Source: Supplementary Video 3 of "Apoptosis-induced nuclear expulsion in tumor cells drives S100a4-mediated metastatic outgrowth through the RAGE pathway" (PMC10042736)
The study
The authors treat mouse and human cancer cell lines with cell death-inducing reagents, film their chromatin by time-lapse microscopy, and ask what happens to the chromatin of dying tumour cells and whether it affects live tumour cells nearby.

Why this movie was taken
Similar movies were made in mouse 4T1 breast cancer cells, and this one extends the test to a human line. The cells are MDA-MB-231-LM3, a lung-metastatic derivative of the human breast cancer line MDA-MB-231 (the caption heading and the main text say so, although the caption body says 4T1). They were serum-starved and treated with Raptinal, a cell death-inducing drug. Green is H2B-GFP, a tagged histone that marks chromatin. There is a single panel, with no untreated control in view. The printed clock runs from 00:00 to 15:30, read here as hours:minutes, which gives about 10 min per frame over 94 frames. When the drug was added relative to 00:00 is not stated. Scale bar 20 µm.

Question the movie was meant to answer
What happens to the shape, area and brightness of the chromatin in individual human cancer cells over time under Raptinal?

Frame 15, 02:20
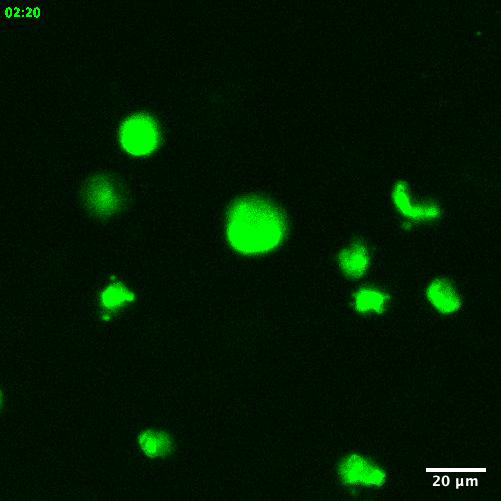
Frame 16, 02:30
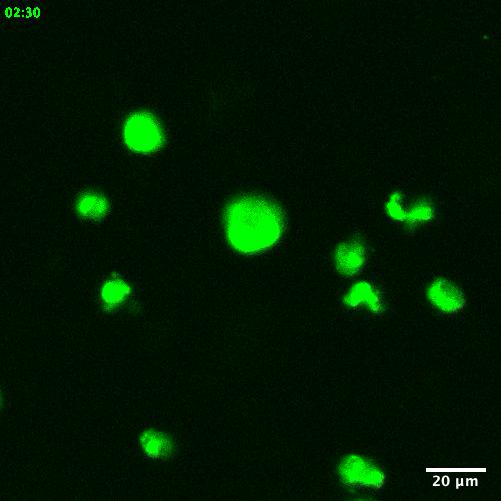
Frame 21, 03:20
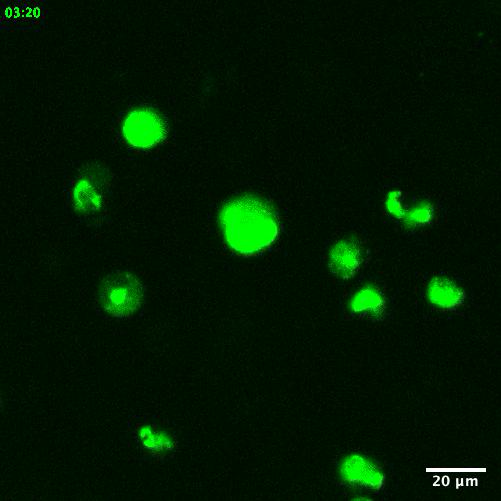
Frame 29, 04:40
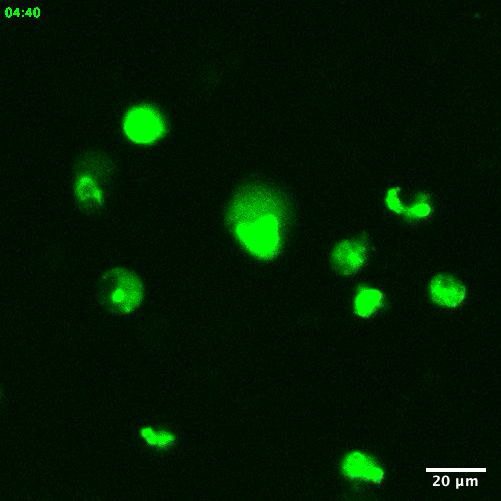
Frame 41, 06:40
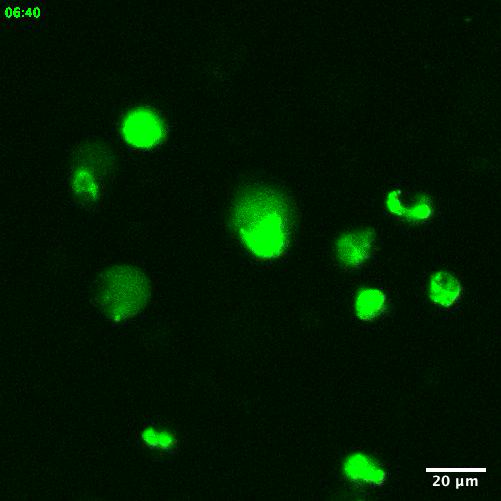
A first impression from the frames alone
Chromatin disperses in two stages about two hours apart, and an unlabelled pocket beside the resistant core disappears with the core. Seen: at 03:00 H2B-GFP fills a disc around a dense core 5-6 µm across. From about 03:50 to 05:10 a dark sector lies against that core, partly outlined by a thin labelled arc. The core dissolves from 05:10 and is gone by about 05:30; the dark sector fills over the same interval and the body begins to widen. Established: nuclear membranes and large organelles can exclude histone-sized proteins. Inference: the pocket and core may be a surviving sealed compartment, such as a nuclear remnant or vacuole, whose membrane failed at 05:10. That would mean two barriers failing in turn, instead of one slow decondensation. The alternative is a core of uncut or crosslinked chromatin that dissolves late, with label then reaching a slowly mixing region.

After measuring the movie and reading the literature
Dying cell's chromatin spreads in two steps
In one dying human cancer cell the tagged chromatin first spread around a dense lump, and about two hours later the lump dissolved as the body began to swell; a dim patch beside it only partly filled in and was probably not a sealed compartment, although no membrane was labelled to test this.

First, the limits. This two-step course was measured in 1 of 8 tracked bodies, and nothing marks a membrane, DNA or organelles in this cell. What the dark sector is, and what fails at 05:10, are inference.

What is seen: at 03:00 H2B-GFP left a compact nucleus and filled a disc about 16.5 µm wide around a saturated core. The disc kept its size for two hours (1915-2035 px, frames 20-31). Between 05:00 and 05:10 the core shrank from 207 to 78 pixels, and was gone by 05:30, while the body began a sustained widening to about 22 µm. Total label was nearly constant. Neighbours show no common focus step and no frames repeat.

The dark sector is real but was over-read. It deepened gradually over frames 21-31 as the opposite side brightened, and it opens to the cell edge without a resolved outline. It began to brighten with core loss, partly because the core moved toward it, peaked 20 minutes after the core was gone, then dimmed again; a dark margin lasted for hours. That argues against a sealed pocket emptied in one rupture (about 8%).

The best guess for the sector is label-excluding packed cytoplasm. In mouse 4T1 cells under Raptinal, transmitted light shows a granular clump in the label-free bite in 2 of 4 cells inspected, but other clumps contain label. The best guess for the late step is membrane failure with ballooning. Against it, this body kept its label for ten hours. I give the joint reading about 40%, a nuclear remnant on the bright side 15%, and late-dissolving chromatin without a second barrier 20%.

The coupling is rare elsewhere. In EO771-LMB cells under navitoclax, 3 of 146 disc tracks lost a core with an area step over 10%, with some label loss; 20 other core losses had none. One disc with a core beside a notch shrank and lost label, and in another the core faded before the area jump. Other human cells dispersed in one step or kept their core.

The source paper reports condensation and a single expansion (Fig. 1, Extended Data Figs 1-3) and not this sequence. The nearest opened paper shows neutrophil chromatin rupturing the nuclear envelope, filling the cell, pausing and bursting the plasma membrane. What remains new is one tumour cell whose core lasted through the pause. A lamin marker plus a membrane-impermeant DNA dye, filmed every minute, would decide which barrier fails.

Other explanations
1) Sealed pocket containing or bordering the core, bursting at 05:10: about 8%. For: near-synchrony of core loss and the start of filling. Against: gradual growth, open edge, filling that peaks 20 min after core loss and then reverses. No membrane test possible.
2) Labelled nuclear remnant on the BRIGHT side (crescent plus core) bursting late into dim cytoplasm: about 15%. For: steep bright/dark boundary at frames 28-31 that is smoothed by frame 34. Against: no membrane seen; label already on both sides.
3) Late-dissolving uncut or crosslinked chromatin with gel swelling, no second barrier: about 20%. For: 20 of 23 EO771 core losses had no >10% area step, and label is retained in this cell. Against: a 12-frame area plateau ends with the core loss.
4) Cell rolling or an out-of-plane gap as whole cause of the sector: about 7%. For: left/right exchange over frames 20-24 at roughly constant total. Against: does not explain lasting widening and core loss.
5) Splice, bleaching, display or global focus artefact: <2%.
The rest is unassigned.

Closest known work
PMC6138659 (opened by passages): in NETosis of neutrophils the lamin layer ruptures, chromatin swells to fill the cell, is held for a short time at the plasma membrane, and the membrane then bursts. Same: spread to cell size, pause, second event. Differs: neutrophils; true NET release; no residual core or label-free sector in the passages read. What is left as new: one tumour cell with a core that persists through the pause and is lost at the start of the second widening.
PMC10042736 (source, opened): apoptosis followed by one chromatin expansion.
Search listings only, not opened: PMC7502743, PMC8720079 and PMC10657445, PMC7184752, PMC12317086.

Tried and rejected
Rejected as causes: global focus shift, repeated frames, bleaching.
Against generality: in the main movie one mid-right body spreads in one step at frame 67 with label kept; the far-right and bottom bodies spread or fade abruptly with label loss (far-right 148 to 100 at frame 79; bottom 98 to 58 to 33 thousand over frames 49-51); the largest cell's area jumps at frame 28 (3741 to 5561 px) but its bright core persists.
Video 2 automatic search gave two candidates: one a merge with a neighbouring ghost plus gradual fading, one a stable kidney-shaped ghost; neither counts.
EO771: the first list of 21 included merges. The stricter filter gave 23, mostly gradual fades; its >10% steps (1.20, 1.58, 1.30) came with total 0.82, 0.92, 0.86, so unlike the human cell some label was lost. The filter also misses cases, such as the disc whose area jumped at frame 9 after core fading (640 to 878 px). No chance-coincidence test was made. The notch-plus-core disc fell in area (798 to 661) and label (80 to 47 thousand), against a swelling reading.

